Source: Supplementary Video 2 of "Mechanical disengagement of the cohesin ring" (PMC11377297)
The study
The authors use purified fission yeast cohesin, a ring-shaped protein complex, in a flow cell without cells. Cohesin is loaded onto λ-DNA tethered to the glass at both ends, using the cohesin loader and ATP, followed by high-salt washes. A streptavidin-coated bead is attached to a biotin tag on cohesin. Optical tweezers move the bead relative to the DNA while a TIRF microscope images the field.

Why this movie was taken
It goes with force measurements on a single cohesin on one λ-DNA, with force applied either along the DNA (x) or perpendicular to it (y). Single greyscale panel; the large ringed bright object near the centre is probably the bead. The text does not say which dye gives the other signals: the DNA stain Sytox Orange was used in some experiments, and cohesin carried a TMR fluorophore. Printed clock runs from 00:25 to 04:59 min:s; scale bar 5 µm.

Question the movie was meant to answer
How do the bead and DNA behave when cohesin is pulled along the DNA, and when it is pulled perpendicular to it?

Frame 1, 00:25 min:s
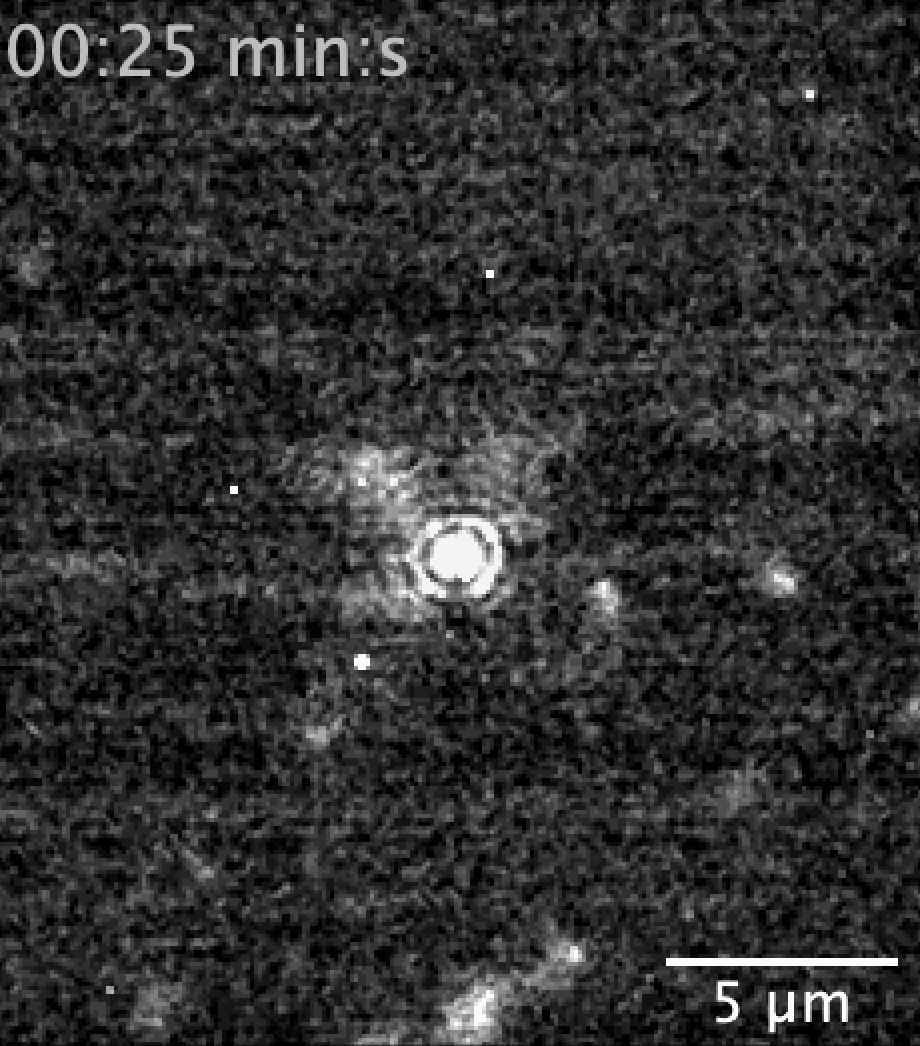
Cohesin is a protein ring, built in fission yeast from the SMC subunits Psm1 and Psm3, the kleisin Rad21 and Psc3. In cells it encircles DNA and holds sister chromatids together. Here the loader and ATP have placed it on λ-DNA, and the salt washes should leave mainly rings that enclose the double helix topologically rather than complexes clinging by charge. In other single-molecule work such rings slide along DNA. The bead on the biotin tag serves as a handle for two tests. A pull along the DNA asks how easily the ring slides and what stops it, while a perpendicular pull should bow the tethered DNA and load the ring's interfaces, the hinge, the ATPase heads and the kleisin contacts, until something holds, opens or detaches.

At this moment the bead is a compact, ringed object with no sign yet of displacement or load. No continuous DNA strand can be traced through it, so neither its link to cohesin nor the DNA's path is established by this frame. The faint horizontal streaks are too weak to assign. The scattered blurred spots could be stained DNA or TMR-cohesin, probably some of it stuck to the glass. Coupling must be judged from how bead and DNA move together.

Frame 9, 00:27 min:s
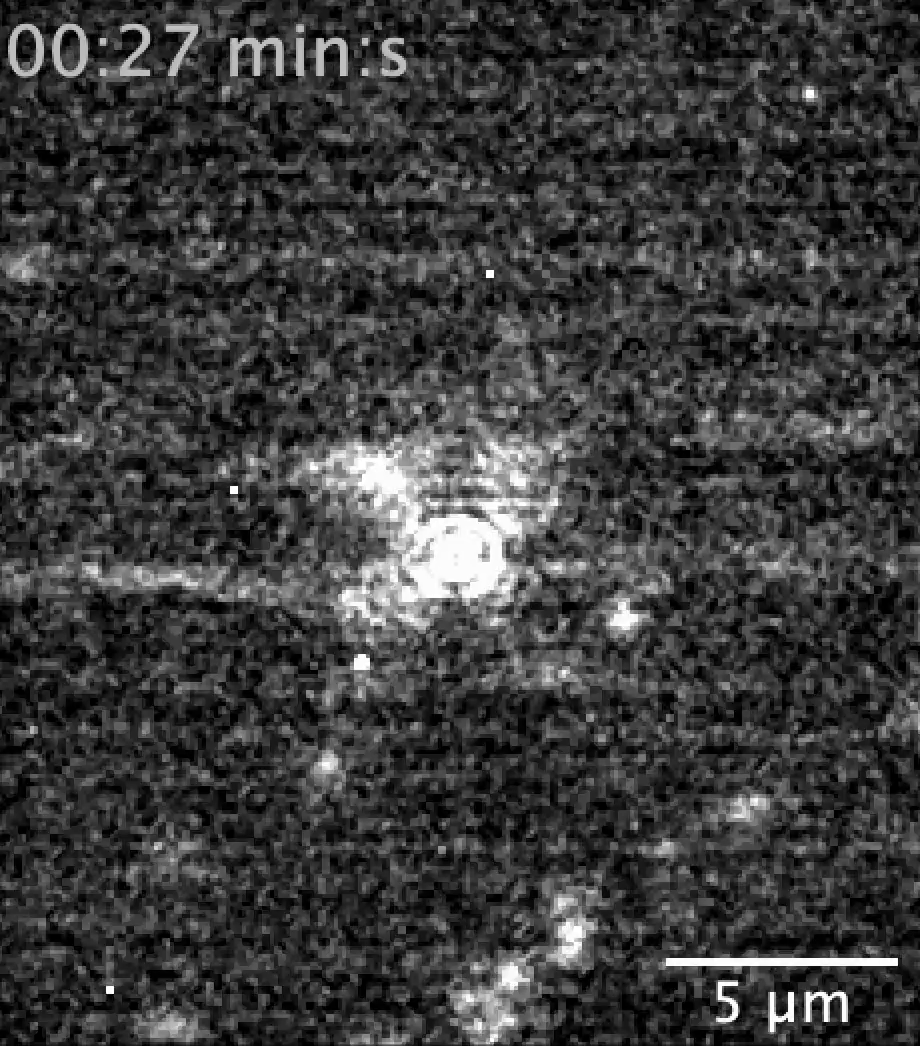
Cohesin is not being pulled yet: the surface-bound coils keep their mean positions around the bead, so bead and DNA are not moving relative to each other. What becomes readable is the DNA. A slender, nearly horizontal strand now runs from the far left toward the bead's lower flank, probably dye-stained λ-DNA, since single TMR-cohesins would give spots rather than a continuous line. The whole field also brightened, so its clearer appearance need not mean any change in the DNA. A second streak above it shows well at 00:26 and fades by 00:27, as expected if slack DNA drifts thermally in and out of the thin TIRF-excited layer.

The strand's slight slope toward the bead could be early bowing or just slack, and its continuation beyond the bead is too faint to show that the bead is holding it.

The blurred spots shift or change shape within a second, so several are more likely flexible DNA coils tethered at one point than the firmly stuck material I suggested earlier.

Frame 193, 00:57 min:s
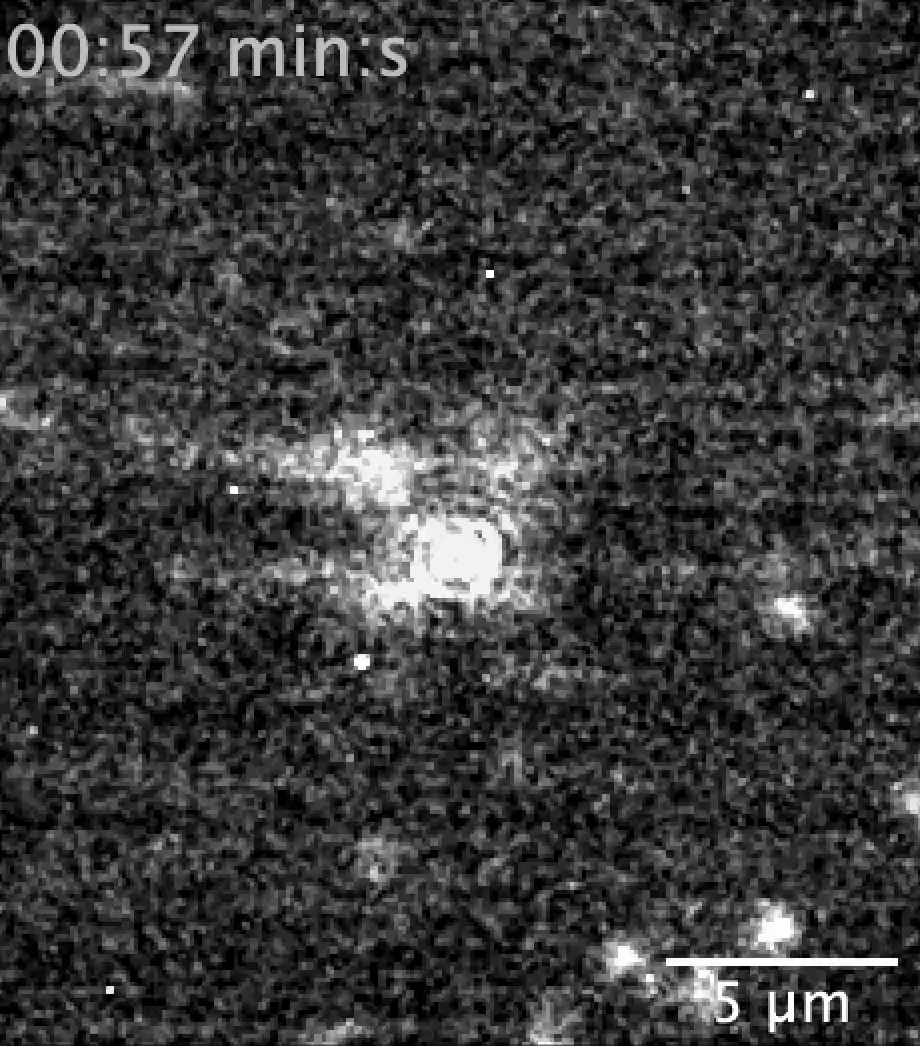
Cohesin is probably now being drawn along the DNA. The trap keeps the bead fixed while, from about 00:32, the surface and its tethered coils slide past along the DNA axis at about 0.15 µm/s, some 3.7 µm to the right by 00:57. The bead therefore travels leftward relative to the DNA.

The lower strand shows what happens at the bead. Its left end moves in with the surface, so the stretch between that end and the bead shortens from more than 9 µm to about 6 µm, yet the strand neither brightens nor bunches up beside the bead, and it stays level. DNA must be passing the bead, as it would through a ring that slides freely. A bead fixed to one point on the helix should have piled up slack on that side. In other work human cohesin diffuses on DNA at about 1.7 µm²/s, similar to fission yeast cohesin [PMC5167347], which would make the drag at this speed far below 0.01 pN, too little to bow a strand.

A detached bead would look the same. Only a perpendicular pull can separate the two.

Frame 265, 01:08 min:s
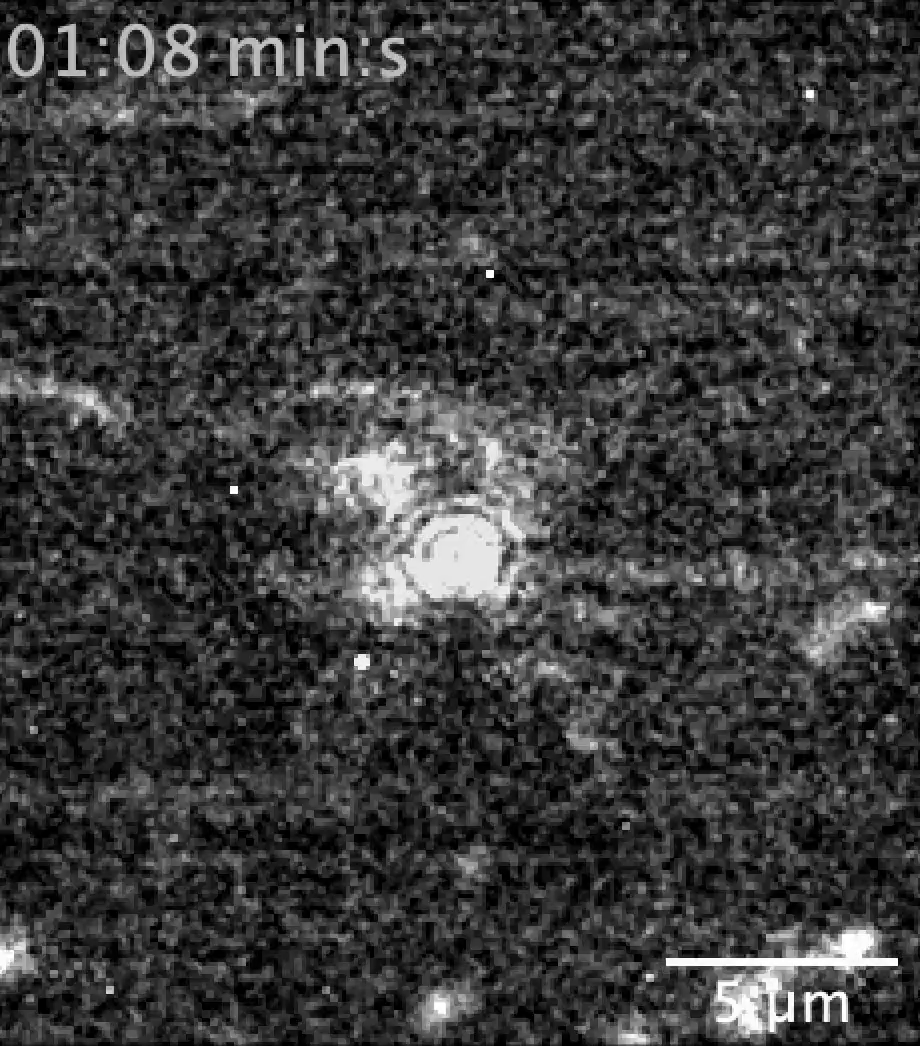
The bead, and any cohesin it carries, is still moving along the DNA at about 0.15 µm/s: the surface passes rightward by another 1.6 µm in 11 s while the trapped bead stays put. The DNA beside the bead stays level to within a few tenths of a micrometre, so sliding with little resistance remains the simplest reading, although an uncoupled bead would also fit.

From about 01:04 a faint, straight strand shows more clearly beyond the bead, level with the line on its other side. The two are probably one λ-DNA passing the bead. The left stretch has not simply faded. Its end keeps travelling in with the surface and is now only about 4 µm from the bead, so that side has become shorter while the helix feeds through to the other. Again no slack collects on the shortening side.

The bright patch on the bead's upper flank stays with the bead, so it is scattered light and not DNA. The upper strand's arch there by 01:06 to 01:08 is probably slack DNA, not a sustained pull.

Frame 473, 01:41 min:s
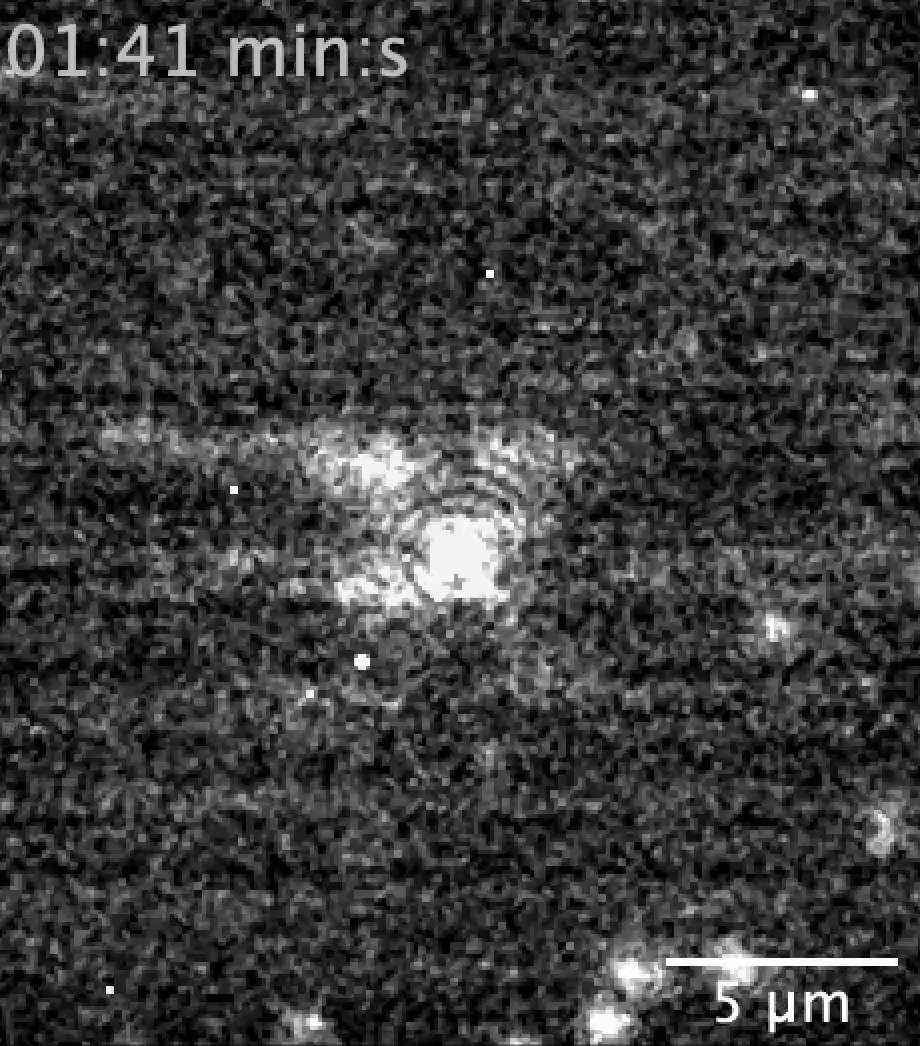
Cohesin's direction of travel along the DNA, if it links the bead to it, has reversed. The surface advanced about 1.1 µm further until about 01:17, then ran straight back at roughly 0.13 µm/s, 3 µm by 01:41. The bead therefore now moves rightward relative to the DNA, probably because the operator drove the stage back.

The DNA simply replays the first run in reverse. At the turn the left end of the lower strand lay only about 3 µm from the bead, and by 01:41 that stretch has lengthened again to more than 6 µm, equally straight and level. The change in which side shows more DNA follows from this travel and needs no change in tension. A ring that gripped the helix should have bunched the DNA on one side and then dragged it back; nothing of the kind builds up. Easy sliding in both directions fits, as does an uncoupled bead.

The bead's bright upper patch ignores the reversal, as scattered light would. The surface shows no net movement across the DNA yet, so the perpendicular test has not begun.

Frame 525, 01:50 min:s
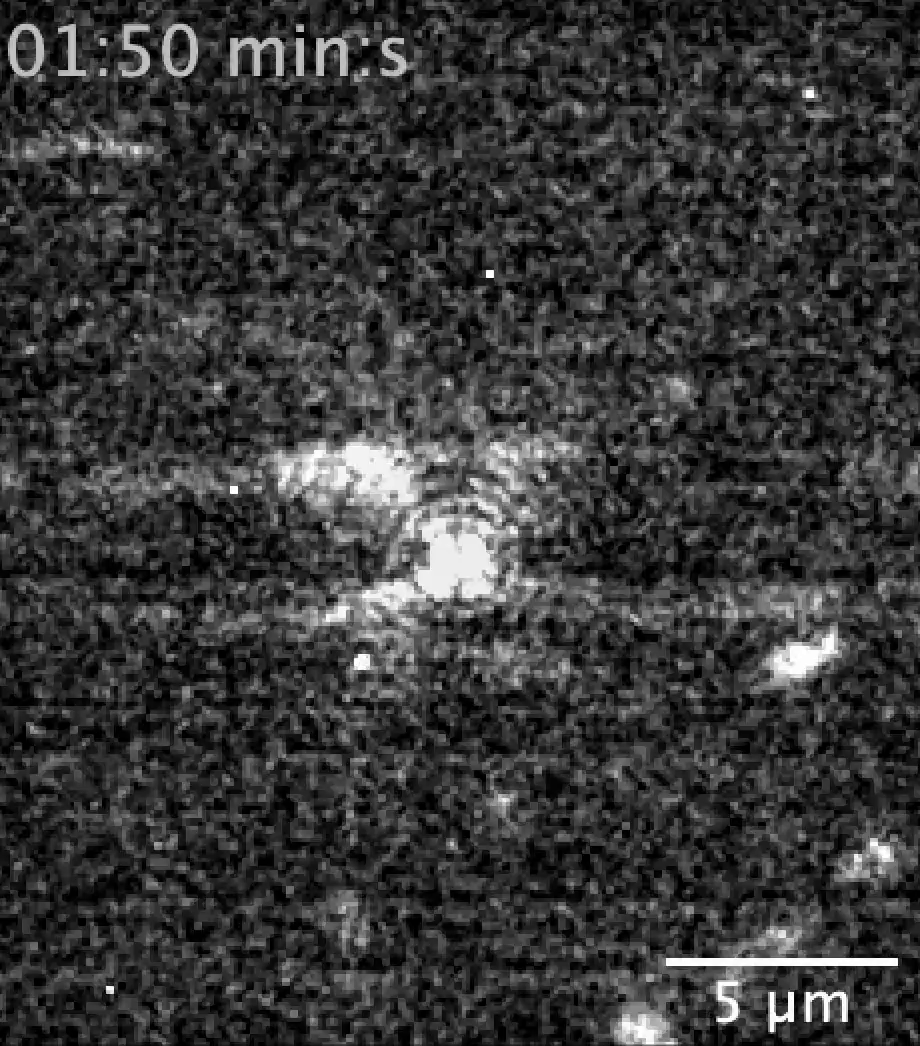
Cohesin's run along the DNA has ended, and a perpendicular pull is probably starting. The surface-bound coils no longer make net progress along the DNA axis. Instead they shift sideways by roughly 0.6 to 1 µm, mostly after 01:46, while the bead stays put, so the bead is being drawn off across the DNA. The upper strand moves with the surface by about 1 µm, which makes it a less likely carrier of cohesin.

The lower strand behaves differently. By 01:50 its left arm slopes up to the bead and its right arm falls away gently, forming a shallow peak of about 0.5 µm at the bead. That is what a ring enclosing the DNA should do: slide freely lengthwise, yet catch the helix when pulled sideways. It is the first hint of coupling, but only a hint, because light scattered beside the bead could mimic the slope. A true bow should deepen as the offset grows, whereas an uncoupled strand would straighten and leave the bead.

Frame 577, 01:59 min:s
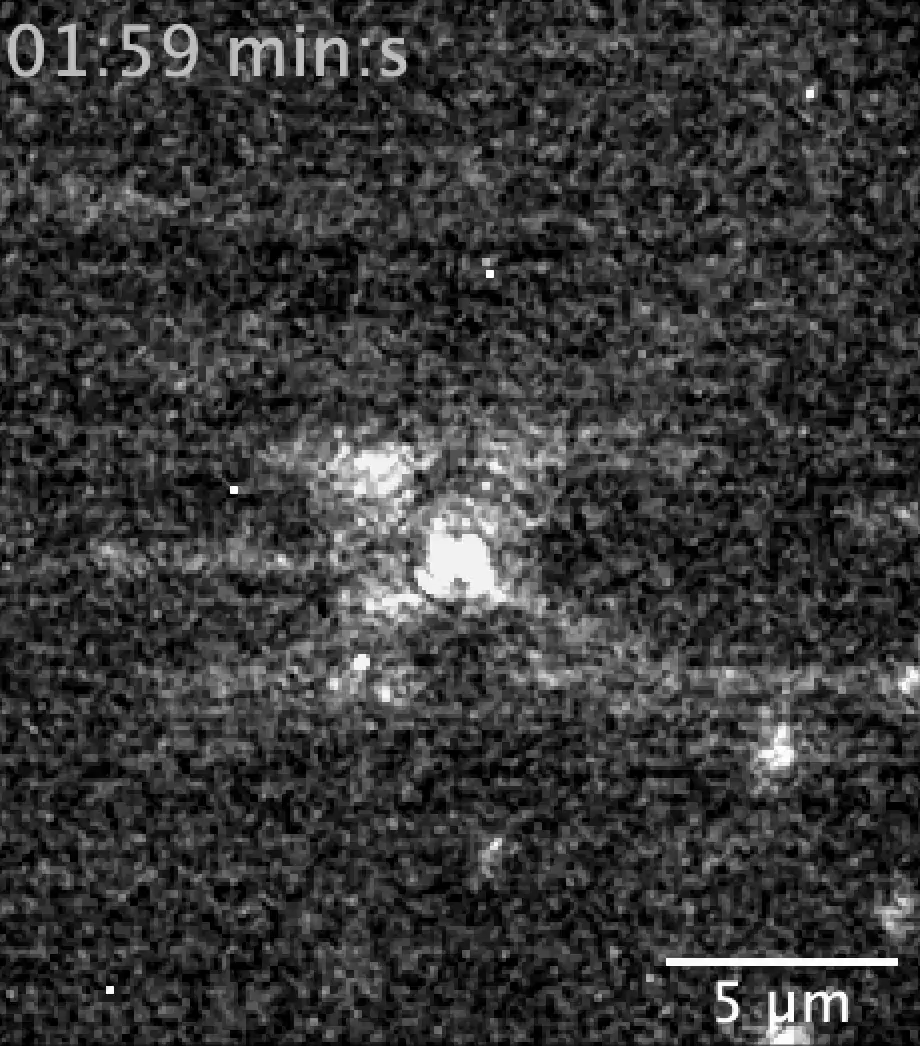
Cohesin is now holding the DNA against a sideways pull. The surface moves another 1.5 µm or so perpendicular to the DNA axis while the trapped bead stays put, and the lower strand no longer follows it at the bead. By 01:55, and more clearly at 01:59, arms run down from both flanks of the bead at about 30 to 35°, levelling off around 2.5 µm below it several micrometres away. They steepen together as the offset grows, which light scattered by a fixed bead could not do.

This turns the hint at 01:50 into good evidence of coupling: an uncoupled strand would have moved away straight. It fits a ring around the helix that let DNA slide through lengthwise yet catches it sideways. The load is probably still small, because much of the bow can come from slack being drawn in.

The level strand that meets the bead's left side is the former upper strand, now carried past by the surface without bending, so it is a neighbour. I see no ring opening or release.

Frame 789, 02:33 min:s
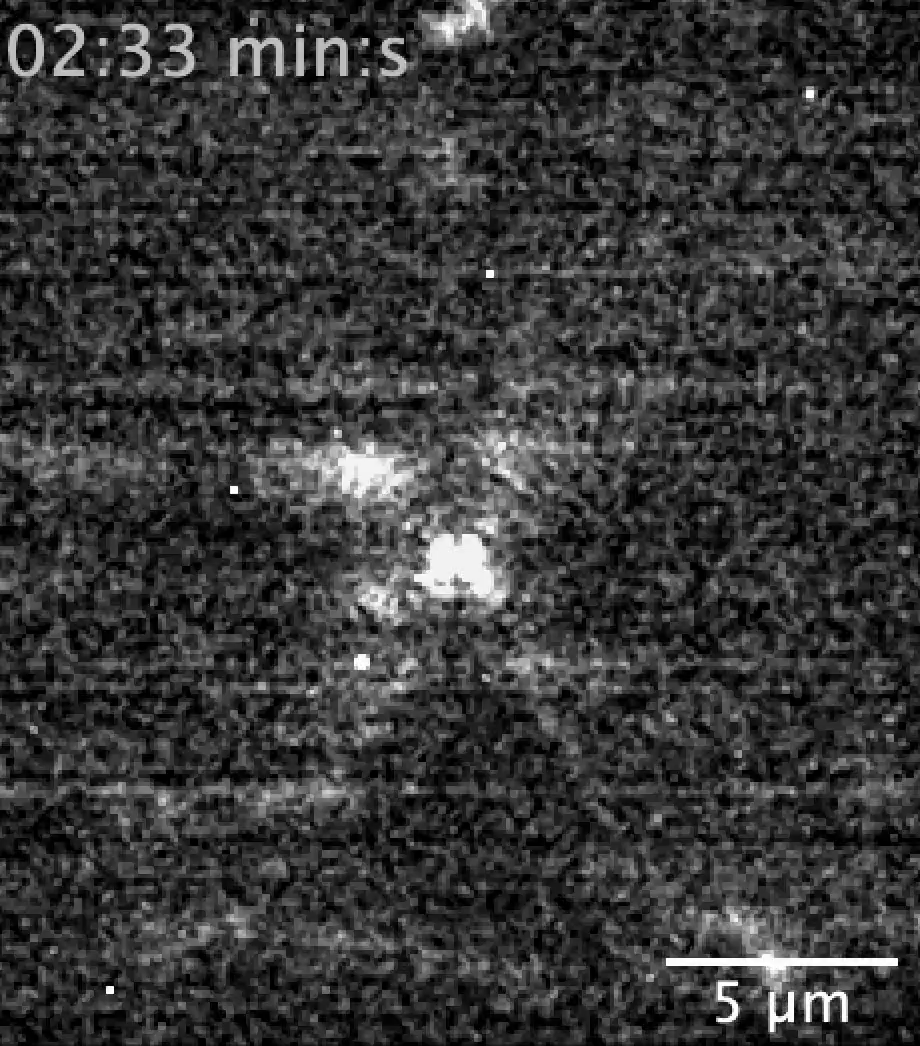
Cohesin keeps its hold on the DNA as the perpendicular pull grows. The surface moves another 4.8 µm off-axis at a steady 0.14 µm/s, and the helix is drawn into an inverted V with its point at the bead. Both arms steepen smoothly, from about 35° at 02:00 to about 60° from the DNA axis by 02:33, with no jump at any point. At 02:05 the right arm is easiest to see, as a fairly straight diagonal toward the bright coil.

After 02:10 the arms look fainter in single frames but are still there when a few seconds are taken together. They also become thinner and straighter, as expected when slack runs out: thermal wobble is suppressed, and each micrometre of the image holds less DNA. Part of each arm may also rise toward the bead, out of the TIRF layer.

The level left strand that travels with the surface reaches the left arm without being bent, so it is a neighbour crossing the field. The short patches beside the bead stay put and are scattered light. A released helix would have straightened within about a second; this one did not.

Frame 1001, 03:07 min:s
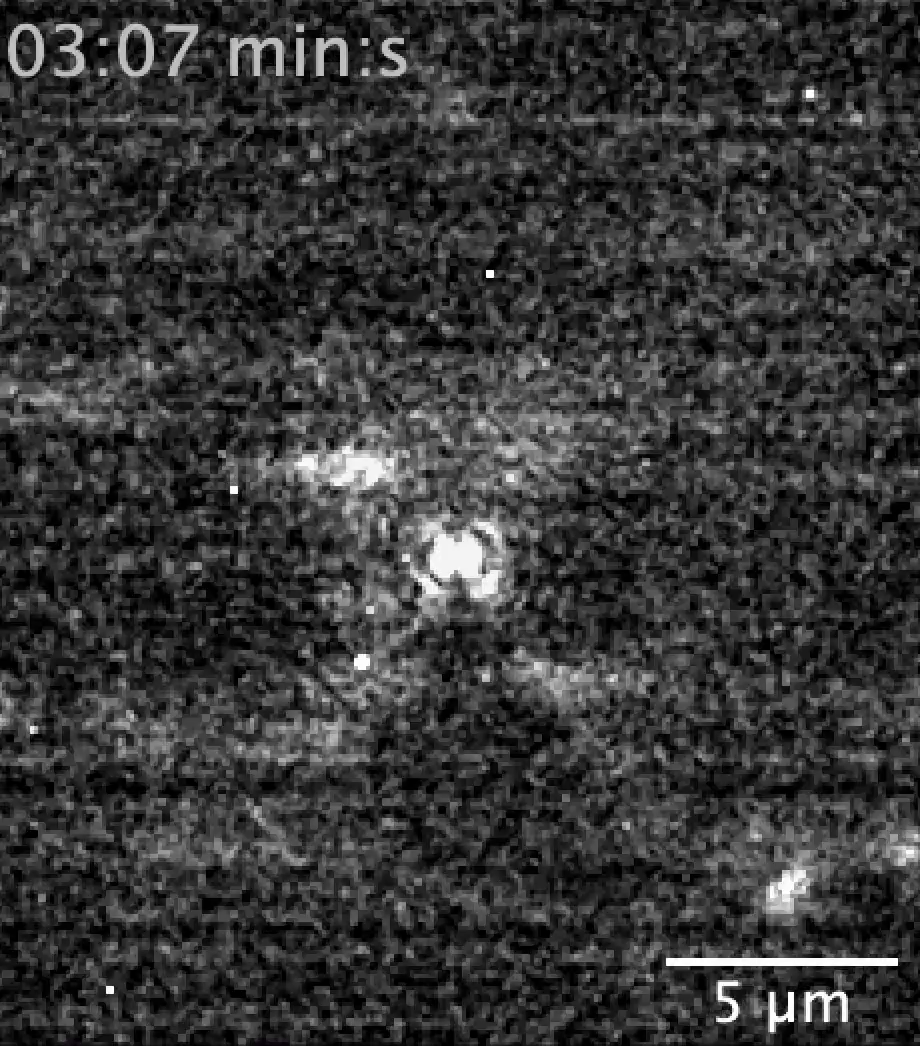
Cohesin held the DNA through the peak of the sideways pull, which is now being relaxed. The surface stopped by about 02:36, some 7.7 µm from where the crosswise pull began, stood still for 20 s, then turned back from about 02:56 at 0.16 µm/s, nearly 2 µm by 03:07.

During the hold the DNA forms a clear inverted V with both arms present together, about 66° and 62° from the DNA axis and traceable nearly 8 µm below the bead. The arms are thin and almost straight, and together they measure roughly 17 µm, about the full length of λ-DNA (16.5 µm unstained, longer with an intercalating dye). The helix is therefore probably close to fully drawn out, so the ring carried real tension here, although the image gives no force. A ring catching the helix at one point would do this.

As the surface returns, both arms begin to flatten together. I see no jump in their angle and no straight strand left behind, so neither the hinge nor any other interface opened far enough to let the DNA out.

